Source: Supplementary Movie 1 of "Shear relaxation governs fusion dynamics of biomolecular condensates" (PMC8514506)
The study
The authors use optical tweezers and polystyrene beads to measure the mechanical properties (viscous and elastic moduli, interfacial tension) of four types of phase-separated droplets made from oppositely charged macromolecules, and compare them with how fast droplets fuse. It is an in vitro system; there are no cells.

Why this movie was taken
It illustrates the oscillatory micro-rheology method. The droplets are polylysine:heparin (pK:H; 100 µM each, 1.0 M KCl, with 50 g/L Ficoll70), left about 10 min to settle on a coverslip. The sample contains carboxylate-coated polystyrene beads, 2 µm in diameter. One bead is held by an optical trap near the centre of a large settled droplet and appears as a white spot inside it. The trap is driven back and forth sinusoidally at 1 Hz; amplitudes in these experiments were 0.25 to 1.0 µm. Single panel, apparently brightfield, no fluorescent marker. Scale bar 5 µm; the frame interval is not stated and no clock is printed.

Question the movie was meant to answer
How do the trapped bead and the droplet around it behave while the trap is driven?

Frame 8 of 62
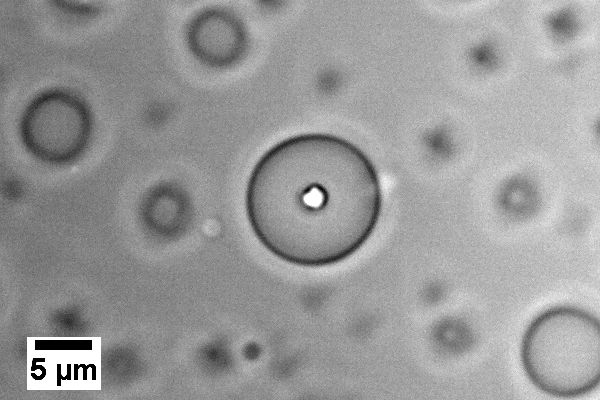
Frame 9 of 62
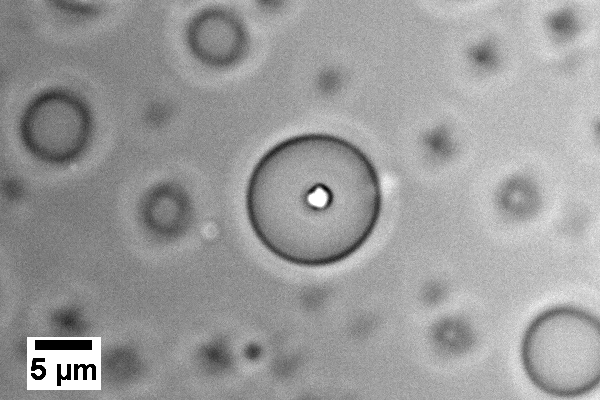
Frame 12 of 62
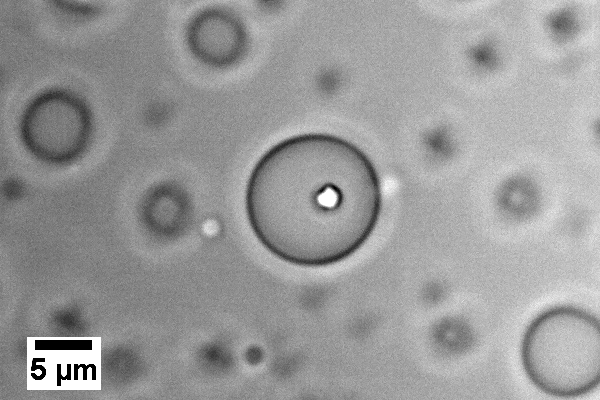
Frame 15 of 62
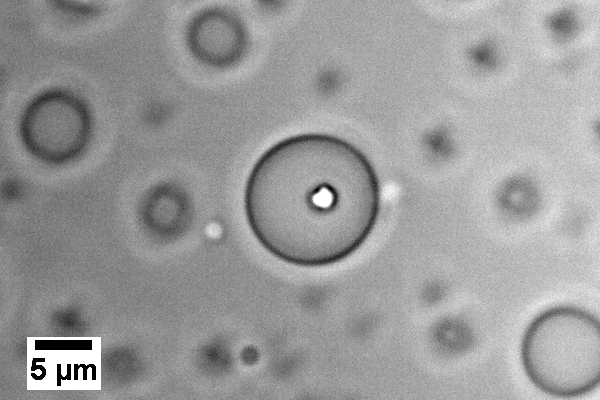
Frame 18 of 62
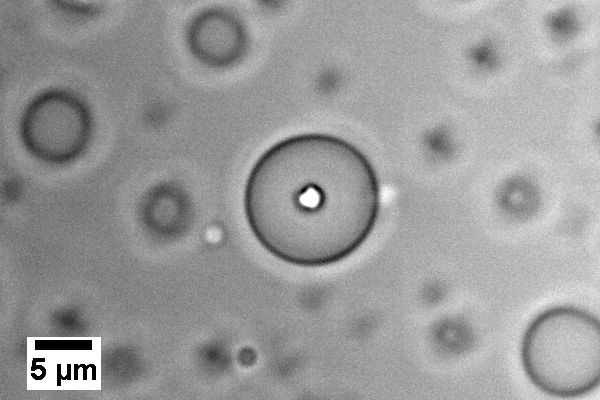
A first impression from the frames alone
The droplet's velocity-phased rocking may be an unplanned readout of the viscosity-to-interfacial-tension ratio that sets fusion speed. Seen: the round outline shifts as one body by about 0.16 µm end to end, most around each bead turn, while neighbours stay put. It leads bead position by roughly 70°. Established: viscous drag follows bead speed, and a liquid drop pinned on glass is restored largely by interfacial tension. Inference: the unexplained 'tether' could be capillary stiffness of a pinned drop. Dividing rocking amplitude (about 0.08 µm) by inferred peak bead speed (about 6 µm/s) gives a response time near 13 ms. For a capillary spring this equals 6π × viscosity × bead radius divided by interfacial tension and an unknown geometric factor. The ratio of viscosity to tension also governs fusion of viscous droplets, so rheology movies may already contain a fusion estimate. A gel-like or adhesive anchor would break this reading.

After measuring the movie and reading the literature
Bead drag rocks the droplet holding it
In the one droplet filmed, sweeping a trapped bead back and forth made the whole settled droplet rock by about 0.16 µm end to end, nearly in step with the force expected on the bead, as if the droplet were held to the glass by a spring whose nature the movie cannot show.

What is missing comes first: force was not recorded with this movie, and only one droplet is oscillated, at one frequency and amplitude. The nature of the anchor and any fusion readout are therefore untested.

What is seen is firm. In 1 of 1 droplet and 4 of 4 cycles, the whole outline oscillates sideways by 81.5 nm while the bead moves 973 nm, leading bead position by 68.1 ± 0.3°. Shape hardly changes. Seven of eight neighbouring objects stay within 1.5 nm and the eighth within 3 nm. The first reader's 0.16 µm, 70° and 13 ms are right.

To ask what holds the droplet, I borrowed forces from other pK:H droplets. Fig. 2b gives 31.4 pN leading the trap by 68.0°, which predicts a bead amplitude of 0.967 µm and a force 73.6° ahead of the bead; Fig. 3a gives 72.7°. The droplet then trails the force by only 4–7°, so at 1 Hz its anchor looks like a nearly elastic spring of about 390–425 pN/µm. Free sliding would trail by 90°.

Surface tension could supply this spring. Stiffness over tension is 6.8–7.4, which a pinned-cap calculation reaches near 115–118° contact angle. This is plausibility, since the angle is unmeasured, and several results point the other way. Fig. 1b shows flatter droplets. Supplementary Fig. 3d shows a largely in-phase force at 0.1 Hz, where a liquid drop on a spring should give about 88°. A bare spring also fails at 40 Hz. Even the water trace in Supplementary Fig. 3b has a smaller phase lead than drag predicts, so borrowed phases may be biased. A gel-like or sticky contact remains open.

The fusion idea is weak. The time does combine viscosity with stiffness, but the geometric factor changes more than twenty-fold between 95° and 150°. The paper's main result is that viscosity over tension alone does not set fusion speed across four droplet types, although it is within 3.4% for pK:H.

A narrower point remains. The paper's equations use laboratory-frame bead motion and nowhere mention droplet motion. In this droplet, relative motion lags by 4.6°, which would inflate the elastic modulus at 1 Hz about 1.3–1.4-fold, provided the fluid moves with the rim. The nearest opened work is the source paper and a description of dual-trap rheology; what is new is the measured rocking of one settled droplet.

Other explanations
(1) Gel-like or adhesive elastic contact with the glass, about 35%: also in phase with force; the 0.1 Hz in-phase force favours some elasticity of this kind; against it, capillary stiffness of the right order is available without it. Not excluded. (2) Direct optical push on the droplet or image lensing, about 4%: should follow trap or bead position, which alone explains 13% of rim variance; both sides of the rim move together. A small in-phase part is not excluded and no empty-trap sweep exists. (3) Stage motion, drift or compression, under 1%: neighbours and scale bar still. (4) Free viscous sliding or rolling with no restoring force, about 3%: displacement would trail the force by 90° and so trail the bead by about 17°, but it leads by 68°; slow drift of about 20 nm could be slight slip. (5) Spring plus viscous loss: could give the 4–7° lag, but that lag mixes droplets and is not measured within one.

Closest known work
Nearest opened: PMC8514506 (source) has the same bead, droplets, forces, moduli and tension, but treats the droplet as fixed. PMC11919717 (passages) describes the Jawerth et al. 2018 dual-trap method (original not opened), in which modulus and surface tension of a condensate are extracted together from active force and passive bead displacement; same idea that driving a bead also loads the interface, but the droplet hangs between two beads, not on glass. PMC12289542 (passages): review of condensate viscosity and tension methods, no sessile rocking in those passages. PMC8595643 (passages): passive bead microrheology in settled condensates, no droplet displacement in those passages. Searches 26, 27, 29–32 and 37 gave no report of a settled condensate rocking under a driven bead; they cover only open-access titles and abstracts. Left as new: a measured amplitude and phase of that rocking for one droplet on glass and its size as a correction to the moduli.

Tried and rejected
Two first tracking runs used a wrong vertical position and caught the halo; discarded and redone at the true rim. Satellite beads were too noisy as flow tracers. Rocking as the general cause of the pK:H low-frequency G′ excess over the Burgers fit: at 1 Hz it has the right size (0.50 with the spring against 0.36 Pa for the fit), but at 0.5 Hz it gives only 0.135 Pa against about 0.35 Pa read from Fig. 3a, and at 0.1 Hz it leaves the phase at 88° against about 20–25° in Supp. Fig. 3d; rejected. An undamped series spring across all frequencies: fails at 40 Hz. In water at 1 Hz (Supp. Fig. 3b, 15 µm sweep) force also leads the trap by only about 25–30° by eye where pure drag should give near 90°, so plotted force phases may carry an in-phase error; this weakens every borrowed phase. Movie 3 stiffness not quoted: its force trace is not tied to that movie and the field drifts about 4 px.

